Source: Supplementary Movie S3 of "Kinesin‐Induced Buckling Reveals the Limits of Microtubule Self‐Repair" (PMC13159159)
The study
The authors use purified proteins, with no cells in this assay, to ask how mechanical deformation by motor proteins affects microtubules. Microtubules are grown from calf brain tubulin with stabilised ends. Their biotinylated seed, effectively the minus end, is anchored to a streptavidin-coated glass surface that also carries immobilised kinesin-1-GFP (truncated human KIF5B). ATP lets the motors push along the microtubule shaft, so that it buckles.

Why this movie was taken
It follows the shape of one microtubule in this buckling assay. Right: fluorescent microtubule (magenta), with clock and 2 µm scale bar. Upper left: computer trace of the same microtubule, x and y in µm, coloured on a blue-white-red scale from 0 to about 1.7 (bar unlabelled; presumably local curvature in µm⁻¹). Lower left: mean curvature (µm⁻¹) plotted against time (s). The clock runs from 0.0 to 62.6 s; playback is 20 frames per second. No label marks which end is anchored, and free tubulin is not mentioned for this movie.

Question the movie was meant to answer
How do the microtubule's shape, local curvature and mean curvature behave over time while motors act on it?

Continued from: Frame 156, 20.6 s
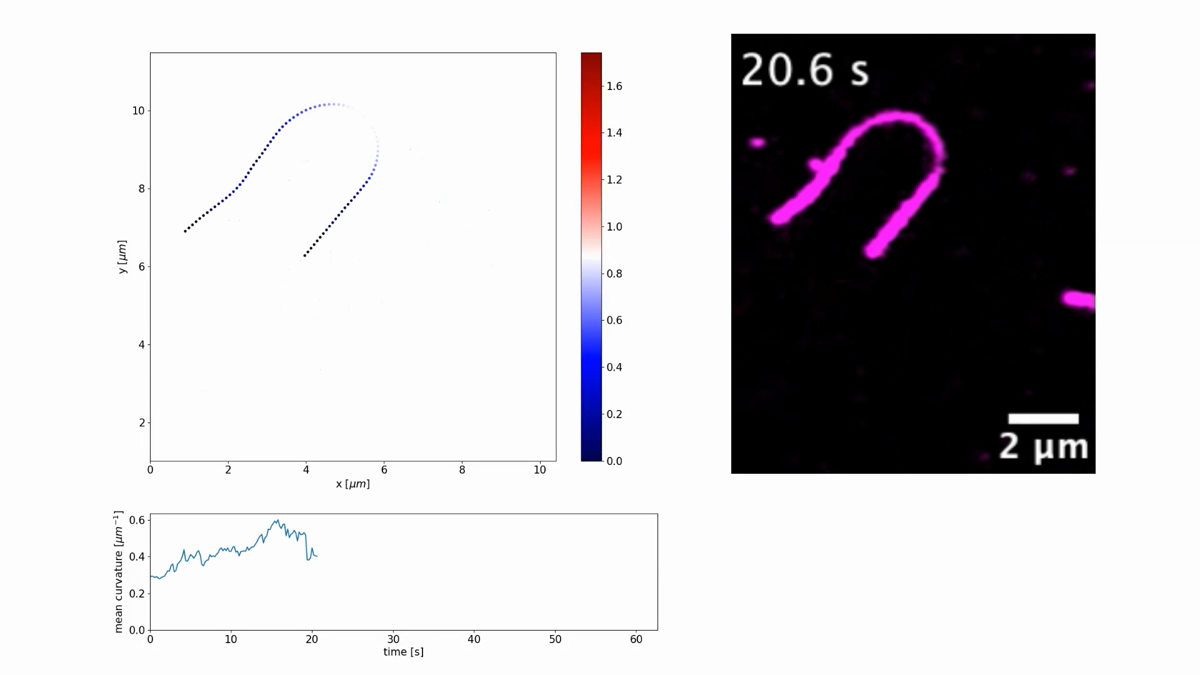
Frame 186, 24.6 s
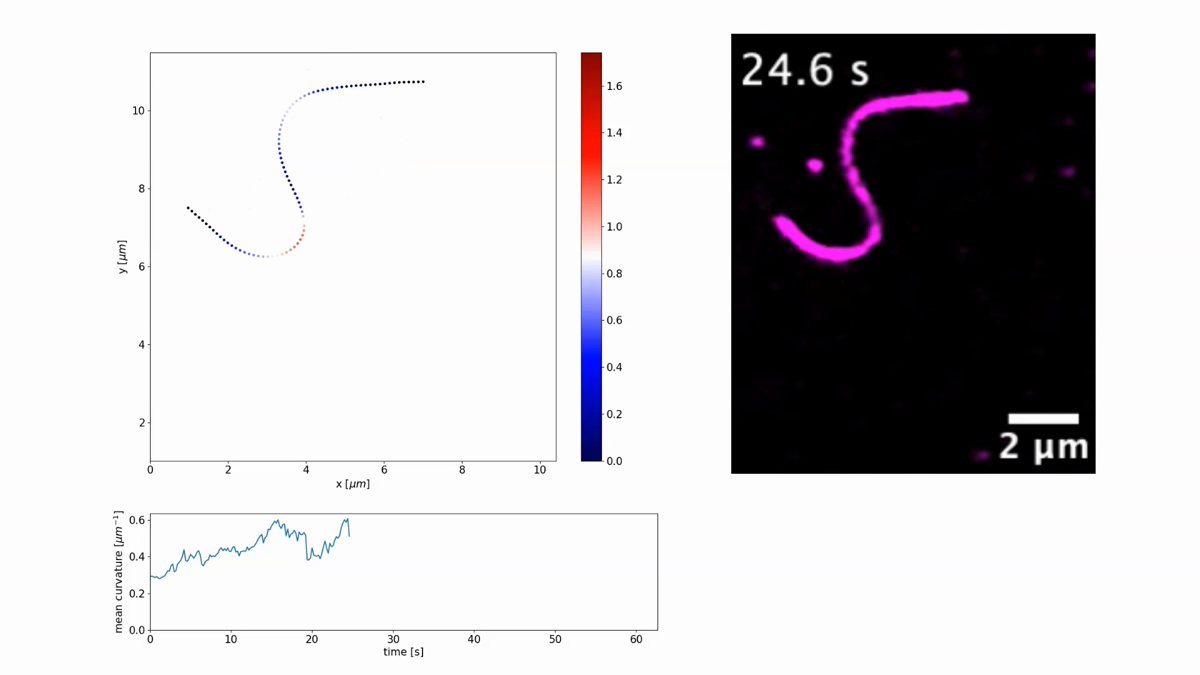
Kinesin rebuilds the two-bend S within about 4 s of the last collapse. As the free arm is pushed and swung away, the hairpin's bend narrows to about 1.1–1.2 µm⁻¹. From 22 s a counter-bend grows about 2 µm from the anchored tip, sharpens to roughly 1.6 µm⁻¹ within the bright anchored stretch, then moves along the shaft toward the free end, as in the 14–19 s cycle. The anchored stretch turns by about 80° while its tip shifts by no more than about 0.1 µm, strong support for a pivoting seed.

Mean curvature climbs from 0.40 to about 0.60 µm⁻¹, matching the earlier maximum, although the ends separate from about 3 to more than 6 µm. Bending is therefore being stored in a second bend rather than by bringing the ends together.

After 24.0 s the free arm swings about 50°, its tip averaging roughly 4 µm/s and briefly reaching nearly 7, too fast for stepping. The outer bend eases and mean curvature falls to about 0.52 µm⁻¹, so motors holding that arm probably let go, a partial release. The shaft repeatedly accepts and loses bends without visible breakage.

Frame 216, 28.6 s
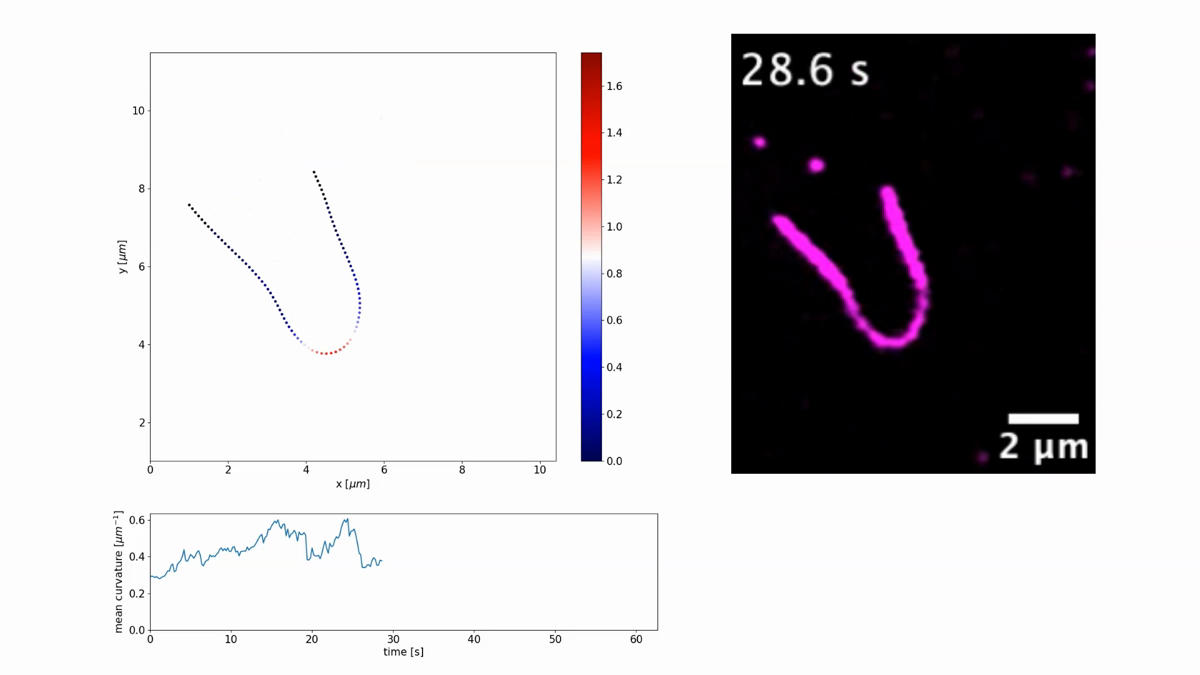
The S collapses into a hairpin a second time, then kinesin starts compressing it again. After mean curvature briefly recovers to about 0.55 µm⁻¹ at 25.2 s, the free arm swings across at roughly 4 µm/s, too fast for stepping, and the outer bend flattens by 26.6 s. Motors holding that arm probably let go. Mean curvature falls to about 0.34 µm⁻¹, lower than after the 19 s collapse and nearer the starting 0.29, which argues against bending having set permanently so far.

From 26.6 s the free arm is fed lengthwise at about 1.4–1.5 µm/s, close to the earlier gliding speed, so stepping could drive it. The surviving bend travels along the shaft toward the free end at only about half that speed, as expected when one arm stays put and the other rolls through the bend. Its peak remains about 1.1 µm⁻¹. By 28.6 s the anchored arm bows slightly about 3 µm from its nearly still tip, perhaps a new counter-bend starting, and mean curvature edges up to about 0.38 µm⁻¹.

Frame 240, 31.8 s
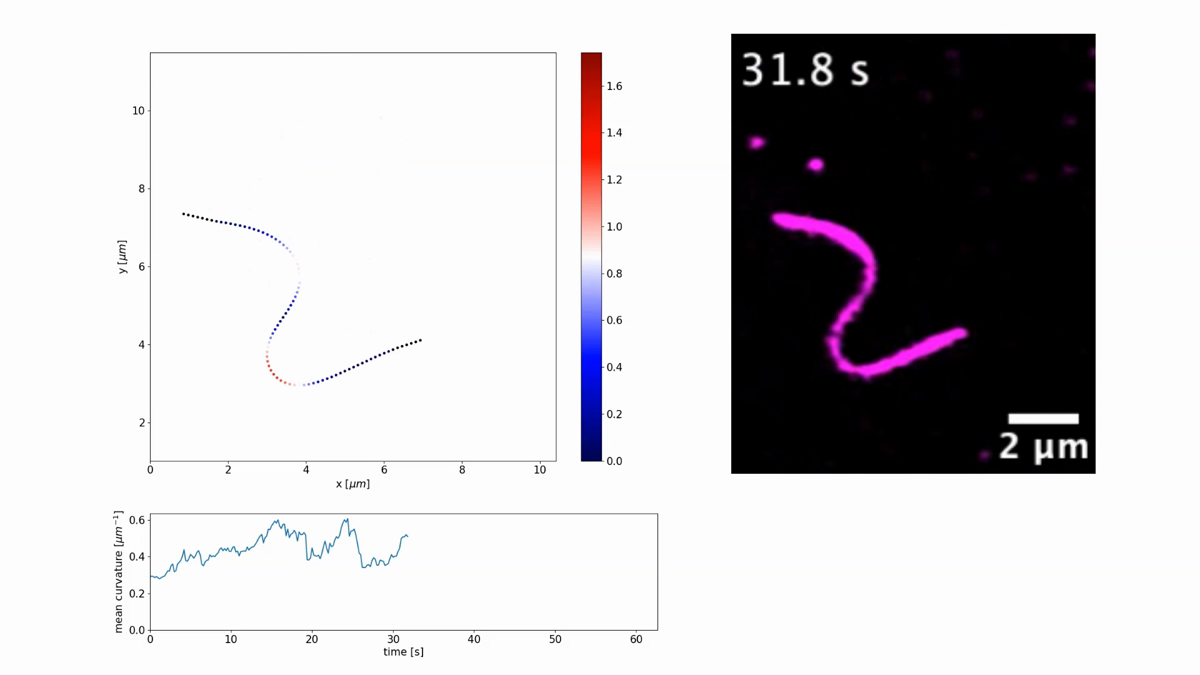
Kinesin rebuilds the two-bend S for a third time, about 5 s after the last collapse, and the slight bow suspected at 28.6 s does become the new counter-bend. Little builds up until 29.6 s. The free arm then swings about 30°, and the anchored arm begins to buckle.

From 30.2 to 31.2 s the free arm is fed lengthwise at roughly 1.4 µm/s, again close to the gliding speed, so stepping could supply this compression. By 31.8 s the arm has swung outward by another 55° or so. Its tip moves at over 4 µm/s, too fast for stepping, so the arm has probably lost its motor hold.

This swing does not relax the shaft: mean curvature rises from about 0.36 to 0.51 µm⁻¹. The counter-bend sharpens to roughly 0.85 µm⁻¹ about 3.5 µm from the anchored tip, the outer bend is about 1.1–1.4 µm⁻¹, and the ends separate from about 3 to 6 µm. The anchored stretch turns about 30° around its nearly still tip, consistent with a pivoting seed.

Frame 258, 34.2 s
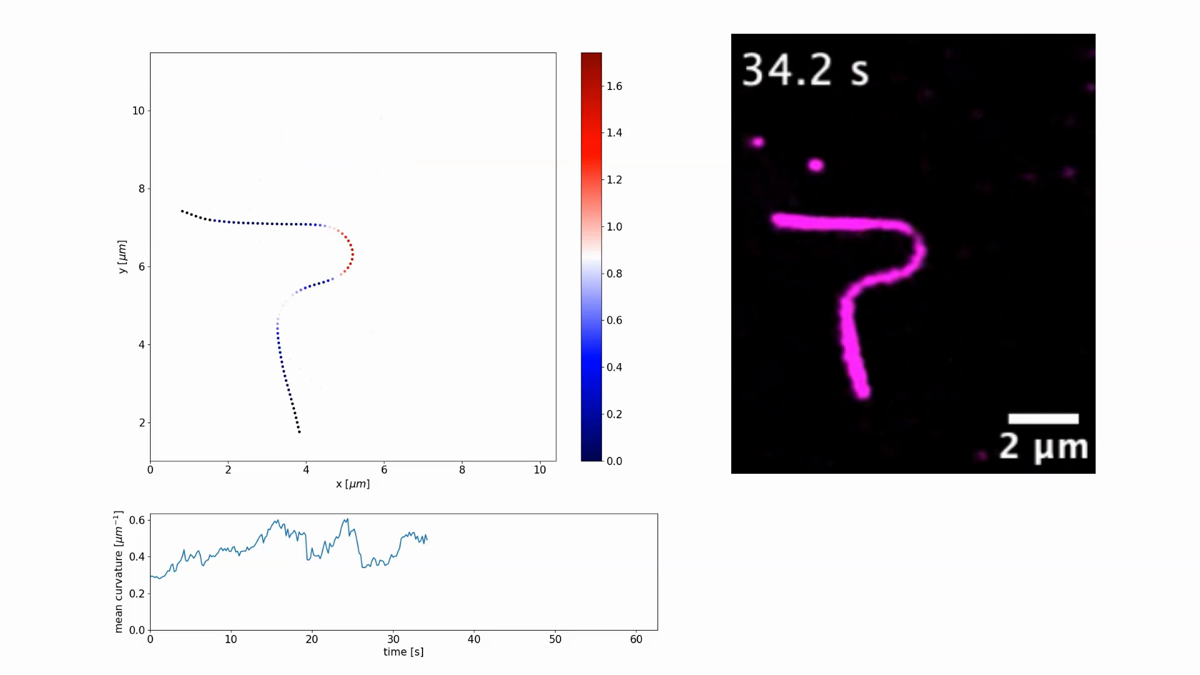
Kinesin carries the third S-shape along the shaft toward the free end, as in the two earlier cycles. The bend nearer the anchor moves from about 3.5 to 5 µm along the microtubule, averaging about 0.6 µm/s and so within stepping speed, while the free arm shortens by roughly 1 µm. Behind that bend the anchored arm lies down nearly straight instead of bowed, probably because fresh kinesin contacts hold it against the glass.

The free arm is first fed inward at about 1.2 µm/s, then swings about 45° between 32.6 and 33.0 s, its tip moving at more than 3 µm/s. That is too fast for stepping, so motors there probably let go. It swings about 100° in all.

Mean curvature stays near 0.5 µm⁻¹ because bending shifts between sites: the bend nearer the anchor sharpens from about 0.85 to 1.6 µm⁻¹ as the outer one eases from as much as 1.5 to roughly 0.9. The S has not collapsed, and the straightened anchored arm shows again that bending there was reversible.

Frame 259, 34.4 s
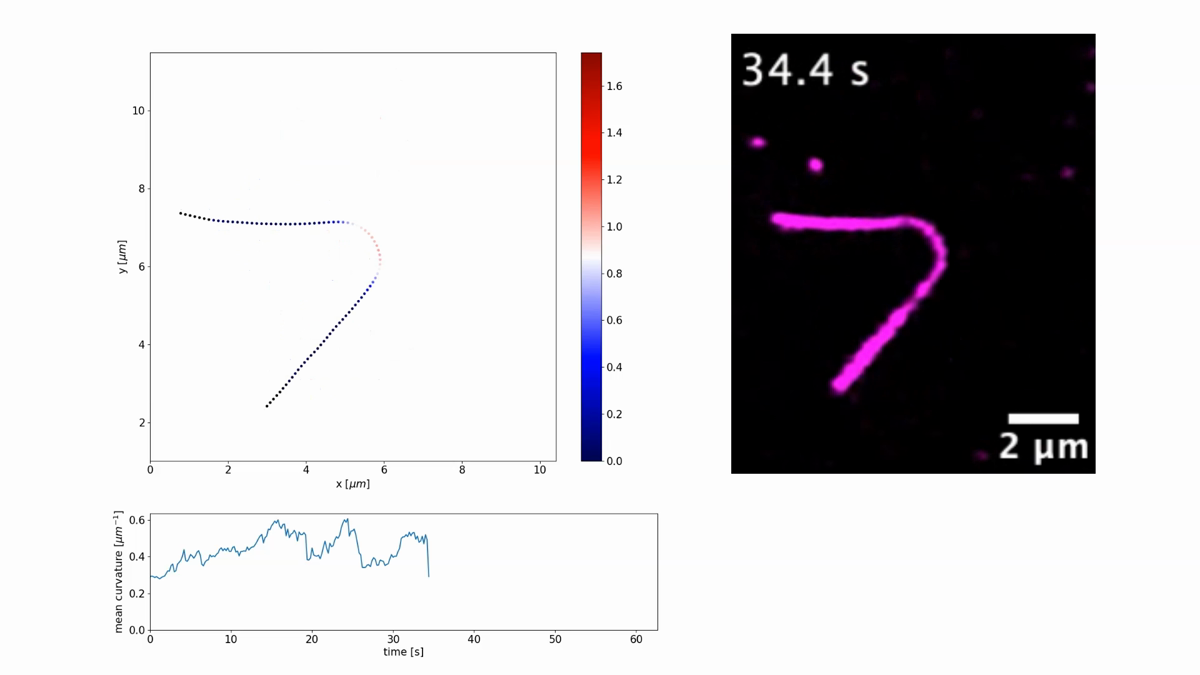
The S collapses into a hairpin for the third time, and within a single 0.2 s step. The bend nearer the free tip vanishes, leaving the free arm straight. Its former bend region springs sideways by 1.5–2 µm while the tip moves about 0.7 µm, several times faster than kinesin can step. Motors holding that bend and arm probably let go together, so stored elastic energy drove the motion.

The anchored arm barely moves, suggesting that its attachments and motor contacts survived. The surviving bend shifts outward by about 0.7 µm and widens, easing from about 1.6 to 1.0 µm⁻¹.

Mean curvature drops from about 0.50 to 0.29 µm⁻¹, back to its starting value and below both earlier collapses, even though the ends come about 0.4 µm closer. Losing a bend again outweighs end-to-end shortening. Three cycles have left no obvious kink or accumulated curvature, favouring elastic recovery, although subtle lattice damage would not be visible here.

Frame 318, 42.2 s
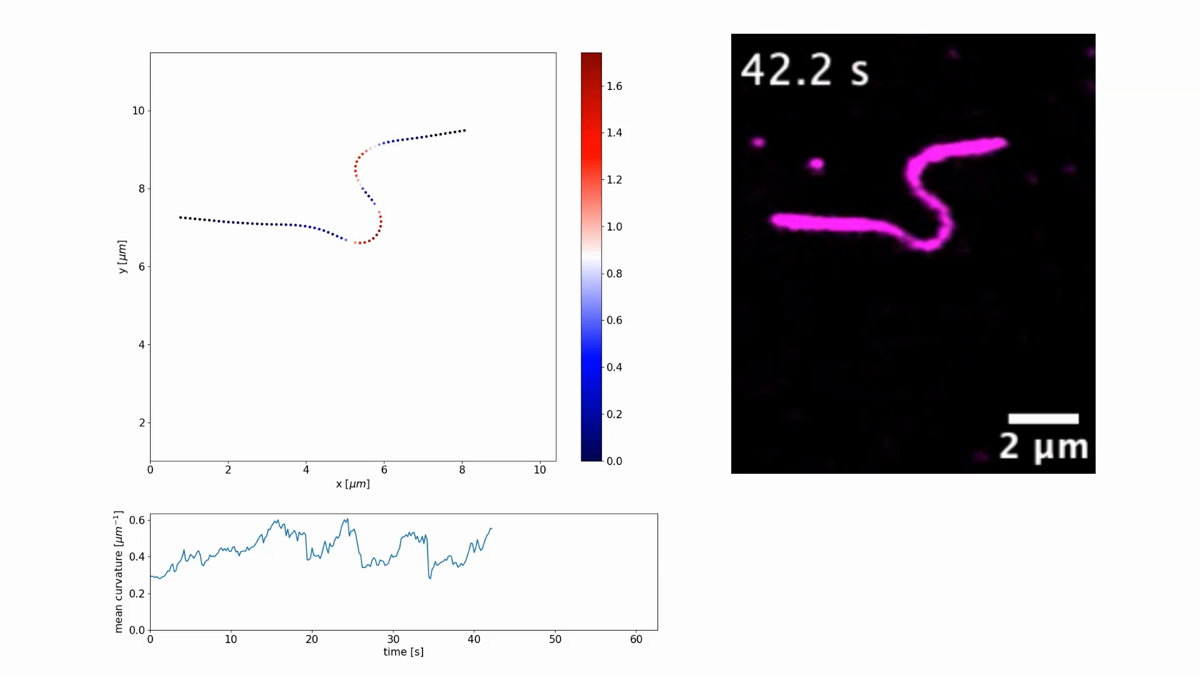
Kinesin builds a fourth two-bend S, compressing the microtubule into its sharpest bends so far. Until 37.0 s the free arm is fed lengthwise at about 1.3 µm/s, close to the gliding speed, so stepping could drive it. The anchored arm bows within 1.2 s of the collapse, so contacts that seemed to survive at 34.4 s soon yielded. Near 38.0 s the free tip slips back about 0.6 µm and mean curvature dips to about 0.35 µm⁻¹, a small recoil that pushing soon reverses.

The counter-bend starts about 2 µm from the still tip and reaches roughly 5 µm by 42.2 s, averaging 0.5 µm/s. Behind it the shaft lies nearly straight again, probably held by fresh motor contacts. Between 39.6 and 40.8 s the free arm swings about 80°, its tip averaging nearly 3 µm/s, too fast for stepping; its motors probably let go.

Further inward pushing sharpens the counter-bend to about 1.7 µm⁻¹, the top of the trace's scale, and the outer bend to about 1.6. Mean curvature rises unevenly from 0.29 to 0.56 µm⁻¹, below the earlier 0.60 maximum because the tight bends occupy short stretches between straight arms.

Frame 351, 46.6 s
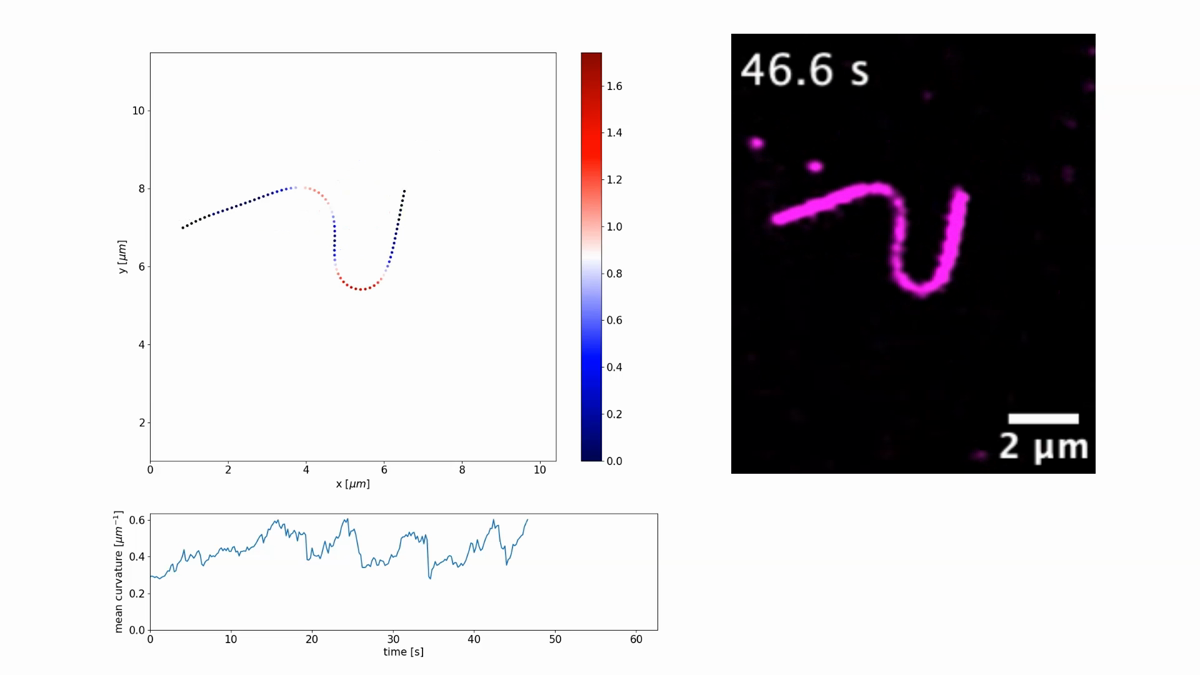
The fourth S collapses into a hairpin, and kinesin builds a fifth faster than any before. Mean curvature first touches about 0.60 µm⁻¹, matching the previous maximum. From 42.8 to 43.6 s the free arm then swings through roughly 95°, its tip averaging about 5 µm/s and briefly nearing 10, too fast for stepping, so its motors probably let go. The outer bend weakens and is gone by 44.4 s, and mean curvature falls to about 0.36 µm⁻¹. That stretch had been bent to roughly 1.6–1.7 µm⁻¹, yet it straightens without an obvious kink.

The anchored arm stays nearly straight through the collapse, but bows by 45.2 s as the free arm is pushed lengthwise into the surviving bend at roughly 1–2 µm/s, broadly consistent with stepping. The new counter-bend reaches about 1.1 µm⁻¹ some 3.5 µm from the anchored tip, while the surviving bend stays sharp throughout, near 1.6–1.7. The anchored stretch turns about 25° around its nearly still tip. Mean curvature is back to 0.60 µm⁻¹ within 3 s, so the repeated bending has not visibly stopped the shaft from storing and releasing strain.

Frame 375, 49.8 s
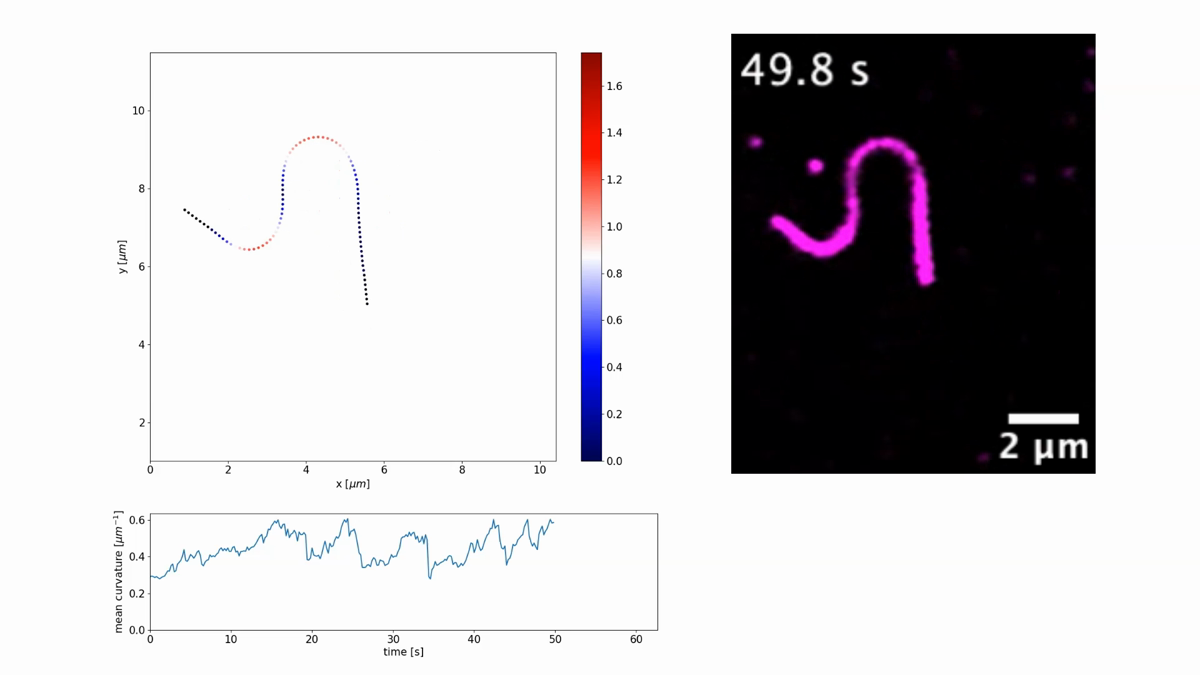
The fifth S gives way and kinesin builds a sixth at once, with no simple hairpin between them. Between 46.6 and 47.2 s the free arm swings through about 95°, its tip at nearly 7 µm/s, far too fast for stepping, so its motors probably let go and elastic recoil threw it outward. The outer bend shrinks to a sharp corner where the dim shaft meets the brighter free arm, perhaps a more flexible junction. The trace smooths this corner to below 1 µm⁻¹, so mean curvature may be slightly underestimated. The corner is gone by 48.8 s without an obvious kink.

Meanwhile the bend nearer the anchor moves from about 3.5 to 5.5 µm along the shaft, roughly 0.6 µm/s and within stepping speed. Behind it a counter-bend grows about 2 µm from the anchored tip, and that stretch turns about 55° around the nearly still tip, again fitting a pivoting seed. Mean curvature dips only to about 0.45 before returning to 0.60 µm⁻¹, because new bending replaces what is released; both bends now reach about 1.2 µm⁻¹.

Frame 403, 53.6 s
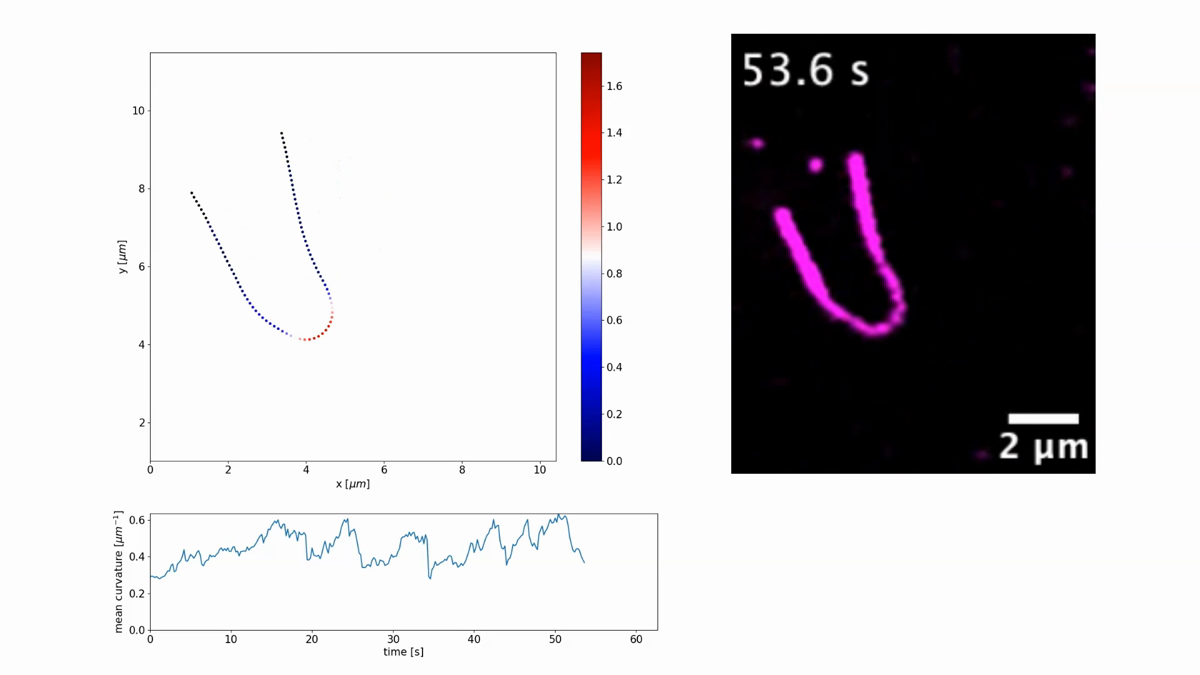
The sixth S collapses into a hairpin, after kinesin loads the microtubule to its highest mean curvature so far, about 0.62 µm⁻¹. Until 51.0 s both bends stay sharp, the one nearer the anchor tightening to about 1.6 µm⁻¹. The free arm then swings through roughly 120° by 52.4 s, its tip at over 4 µm/s, too fast for stepping, so its motors probably let go and the outer bend unwinds. Mean curvature falls to about 0.43 µm⁻¹, then to 0.37.

A corner lingers near 52.4–52.8 s where dim shaft meets bright arm, as in the previous cycle, strengthening the idea of a more flexible junction there; it has straightened by 53.6 s.

The surviving bend moves from about 2 to 5 µm along the shaft, averaging 0.8 µm/s, within stepping speed. Behind it, the previously bent anchored stretch straightens, so bending there was again reversible. From 52.8 s the free arm is fed inward at about 1.6 µm/s, suggesting that motors have regained their grip.

